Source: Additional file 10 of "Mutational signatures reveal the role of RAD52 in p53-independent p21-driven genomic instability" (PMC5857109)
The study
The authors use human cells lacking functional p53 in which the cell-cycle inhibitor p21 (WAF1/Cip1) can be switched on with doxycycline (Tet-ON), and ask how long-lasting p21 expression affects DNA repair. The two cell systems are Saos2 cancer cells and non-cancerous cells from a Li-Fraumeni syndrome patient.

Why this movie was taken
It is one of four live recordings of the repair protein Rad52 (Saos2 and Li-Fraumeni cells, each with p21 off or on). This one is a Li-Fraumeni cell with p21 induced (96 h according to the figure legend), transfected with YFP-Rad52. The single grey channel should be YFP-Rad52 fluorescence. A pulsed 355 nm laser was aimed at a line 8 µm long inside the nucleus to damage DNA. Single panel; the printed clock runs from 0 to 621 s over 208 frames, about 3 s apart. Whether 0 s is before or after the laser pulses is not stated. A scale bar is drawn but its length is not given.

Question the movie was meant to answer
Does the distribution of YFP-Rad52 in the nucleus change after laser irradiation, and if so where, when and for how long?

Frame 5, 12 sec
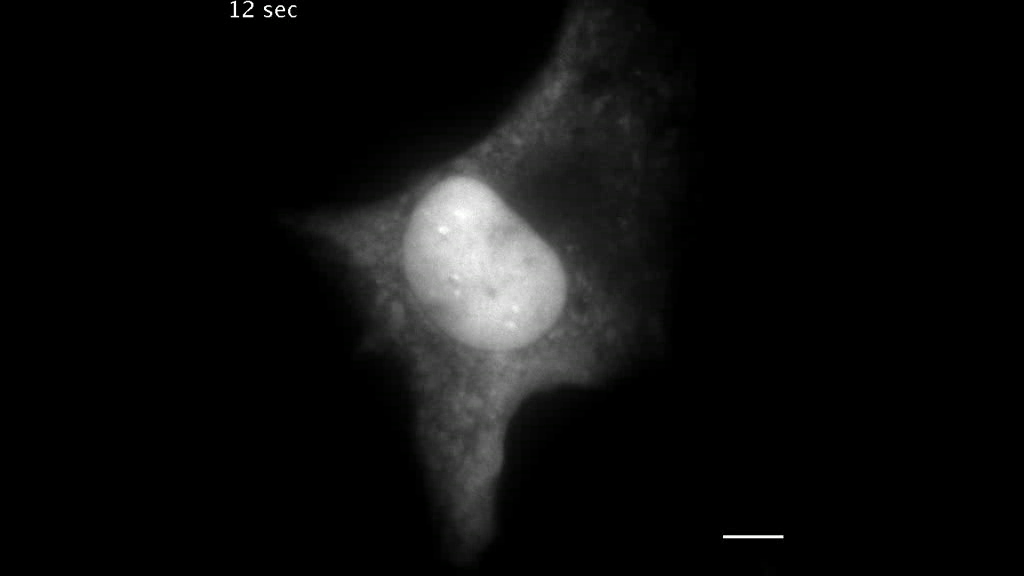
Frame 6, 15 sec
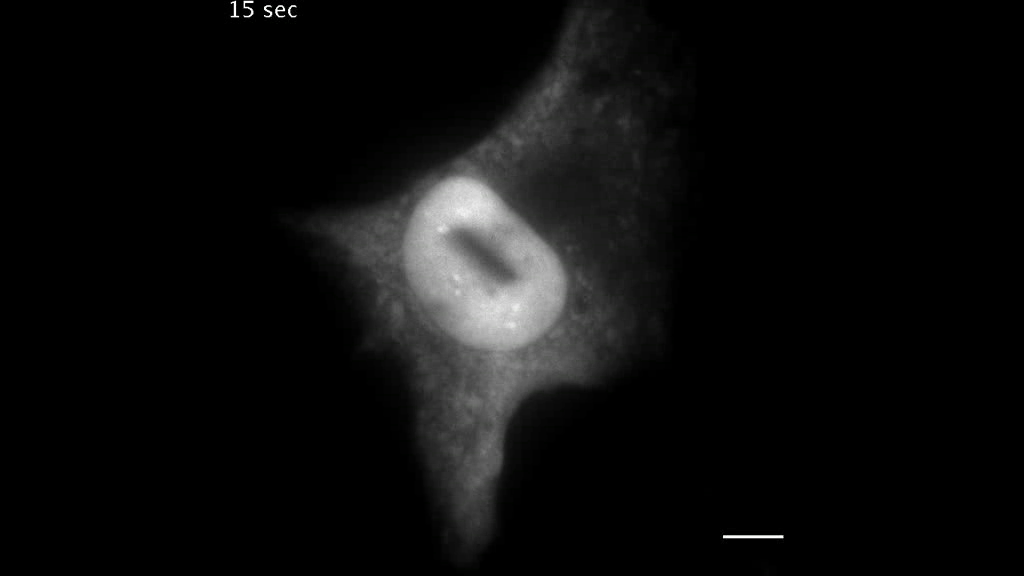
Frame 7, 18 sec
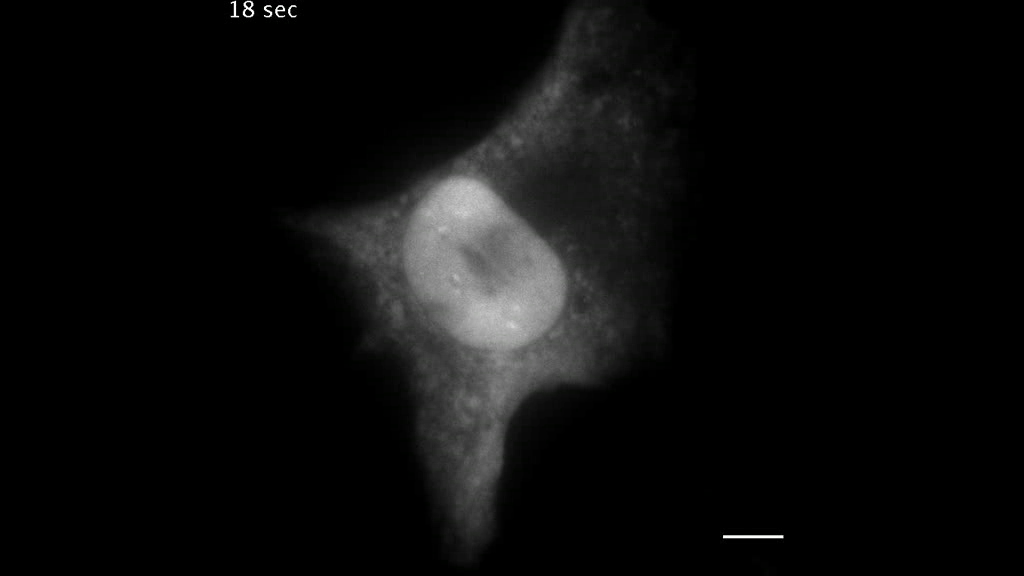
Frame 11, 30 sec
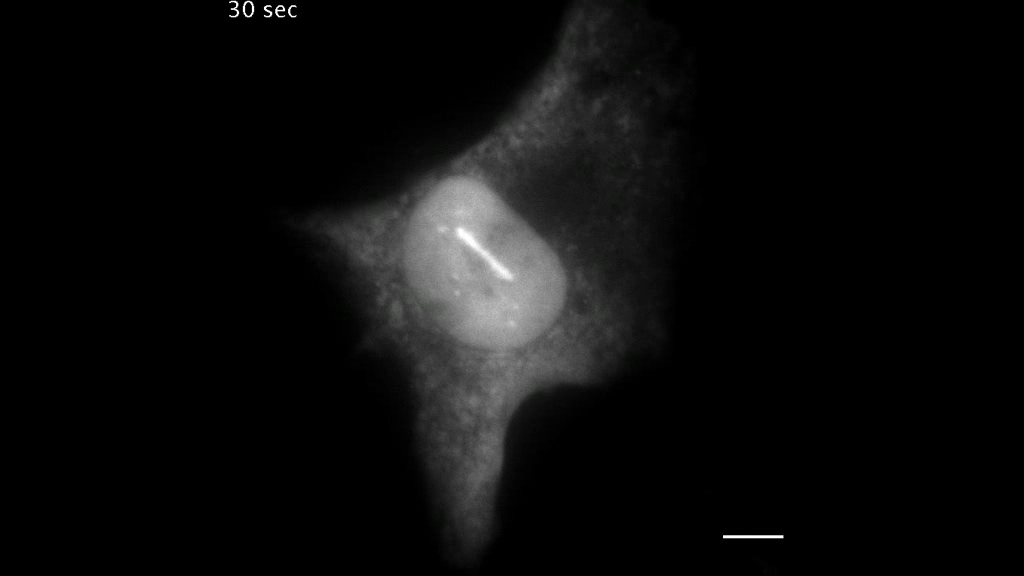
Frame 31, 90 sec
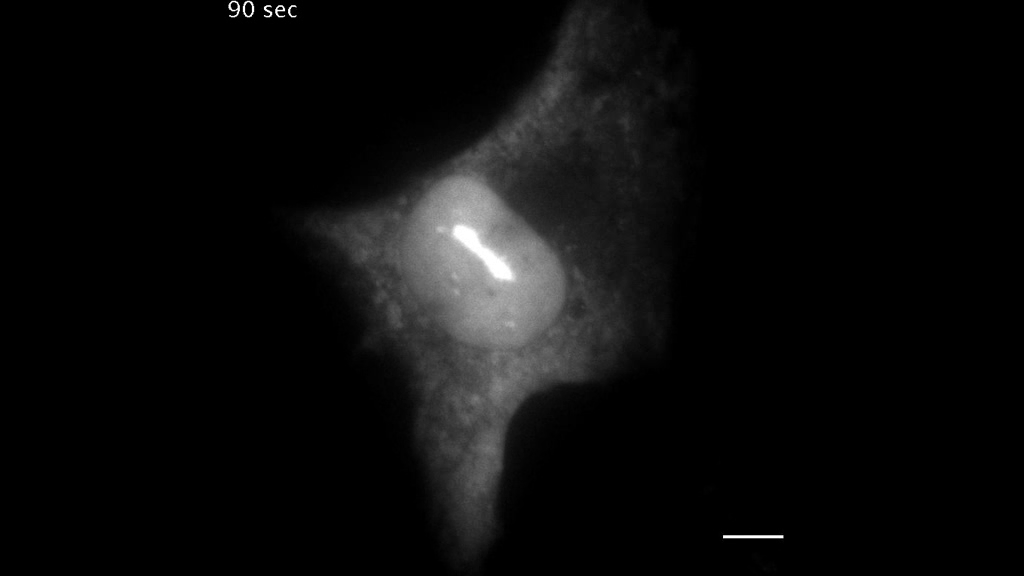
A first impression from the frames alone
Rad52 accumulates on damaged chromatin within seconds, probably before extensive resection. Seen: after the bleached band at 15 s, a thin line rises above its surroundings from about 21 s (6-9 s after the strike began). It is the brightest structure by 30 s and clipped by about 45-90 s. Established: Rad52 classically binds resected, often RPA-coated single strands, and extensive resection usually takes minutes. Inference: the first binding may use another signal, such as PAR, RNA-DNA hybrids at transcribed damage, or single strands exposed directly by a dense laser dose. Established: 96 h of p21 could change which of these are abundant. Overexpression and high laser dose are the ordinary alternatives.

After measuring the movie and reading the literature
Repair protein Rad52 reaches laser damage within seconds
In three of three readable cells, two with p21 on and one with p21 off, a fluorescent repair protein called Rad52 gathers along a laser cut in the nucleus about six to twelve seconds after bleaching appears, as the paper already reports and plots; why it comes so early was not tested.

The deciding tests for the cause (RPA, PAR, transcription, resection block, dose, YFP alone) are absent from this material. What can be checked is the timing, and it holds in 3 of 3 readable Rad52 cells.

When the 355 nm laser is drawn across the nucleus, YFP-Rad52 first vanishes from a broad band (15 s on the clock) and returns as a narrow line. Relative to its flanks and the pre-strike image the line is in excess at 21 s; relative to the whole nucleus at 24 s. It is about 10 px wide in a 40 px band and overshoots its surroundings, so this is not just refilling. No nuclear pixel is clipped in frames 6-9. Clipping begins at 27-30 s and reaches 93% of the line, so peak and half time cannot be read.

A Li-Fraumeni cell without p21 and a Saos2 cell with p21 pass baseline at 6 s against the flank (12 s and 6 s against the nucleus). Saos2 without p21 is too saturated to judge. Thus p21 is not required, on one p21-off cell; whether it changes the amount is open. Speed is not peculiar to Rad52: polymerase kappa without p21 is as quick, though with p21 it is slow and weak. That slow case is only a weak argument against an artefact, since that cell was bleached less.

Fading is less general. It is clear here (1.50 to 1.08) and in Saos2 p21-on (2.70 to 1.57), but Li-Fraumeni p21-off goes 1.43, 1.28, 1.40.

The paper reports the finding: 'fast recruitment and maintenance of Rad52', with steep mean curves in Fig. 5c. Its p21-on Li-Fraumeni mean stays near 1.8, so this fading cell is not typical. The paper does not discuss why Rad52 arrives so early.

The nearest paper opened, PMC10516656, describes a transient first RAD52 wave within about a minute, transcription-dependent and EXO1-independent, before a resection-dependent wave. The onset here fits; the persistence in one cell and in the published means fits less well, and highest points near 57-93 s are later than its 35-55 s window. PMC3408406 and PMC8470695 report slower RAD52, so damage type and density matter.

The observation is confirmed. 'Before extensive resection' is plausible from outside evidence, about 65% for the known first wave, but untested in these cells; strands exposed by the laser or PAR may contribute. Little is new: the onset is already plotted in the source and the idea is published.

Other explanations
1) Single strands or dense mixed damage made directly by the laser, bound by overexpressed YFP-Rad52: about 35% as a contributor (not exclusive). For: Rad52 visibility depends strongly on damage density in PMC3408406. Against: nothing decisive; no dose series. 
2) PAR or chromatin relaxation: about 25% as a contributor. For: seconds timescale; Polκ p21-off is as fast (3-6 s), so speed is not Rad52-specific. Untested. 
3) Optical artefact (photoconversion, autofluorescence, refilling alone): about 5%. Against: narrow line overshoots its flanks, rises for tens of seconds in unsaturated cells, later falls. Polκ p21-on gives only a slow weak line (above baseline at ~36 s), but this is a weak control: a different fusion, and bleached less (0.70 against 0.43 here). No YFP-only control. 
4) Early onset requires p21: about 5%. Against: 1 of 1 readable p21-off cell shows it (6 s flank, 12 s nucleus, against 6 s and 9 s here). p21 changing the amount cannot be judged from one cell per condition with this saturation.

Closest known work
Nearest: PMC10516656 (opened; 2023). GFP-RAD52 on laser tracks in HCT116 and U2OS: transient first wave within ~1 min, transcription- and ARID1A-dependent, EXO1-independent, in G1 and S/G2; then a slower EXO1-dependent wave; it credits earlier papers for noting transcription dependence. Same: protein, live laser assay, rapid onset, and the proposed interpretation. Different: 800 nm laser, cells, no p21. Left as new: only the same onset in p21-inducible p53-deficient cells, which the source itself plots. 
PMC3408406 (opened; 2012): Rad52 foci after ions visible at ~10 min or hours depending on density; slower. 
PMC8470695 (opened; 2021): RAD52 half time above 10 min in HeLa; conflicts, perhaps reflecting a later wave or other damage. 
PMC6175878 (opened by passages; 2018): RAD52 recruited by CSB and R-loops after ROS; no seconds-scale kinetics in the passages read. 
PMC7275041, PMC7026659: abstracts only.

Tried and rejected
Refilling of the bleached hole as sole cause: rejected. Saturation creating the onset: rejected, no clipped pixels in frames 6-9. p21 being required: against it 1 of 1 readable p21-off cell. Rad52-specific speed: not supported, Polκ p21-off as fast. My earlier wording that the line fades with or without p21 is withdrawn: the Li-Fraumeni p21-off line did not fade steadily. Automatic masks in a check missed the track in Saos2 p21-off and Polκ p21-on and were discarded; Polκ p21-on was re-measured in a check. The search for RPA arriving within seconds found nothing decisive.

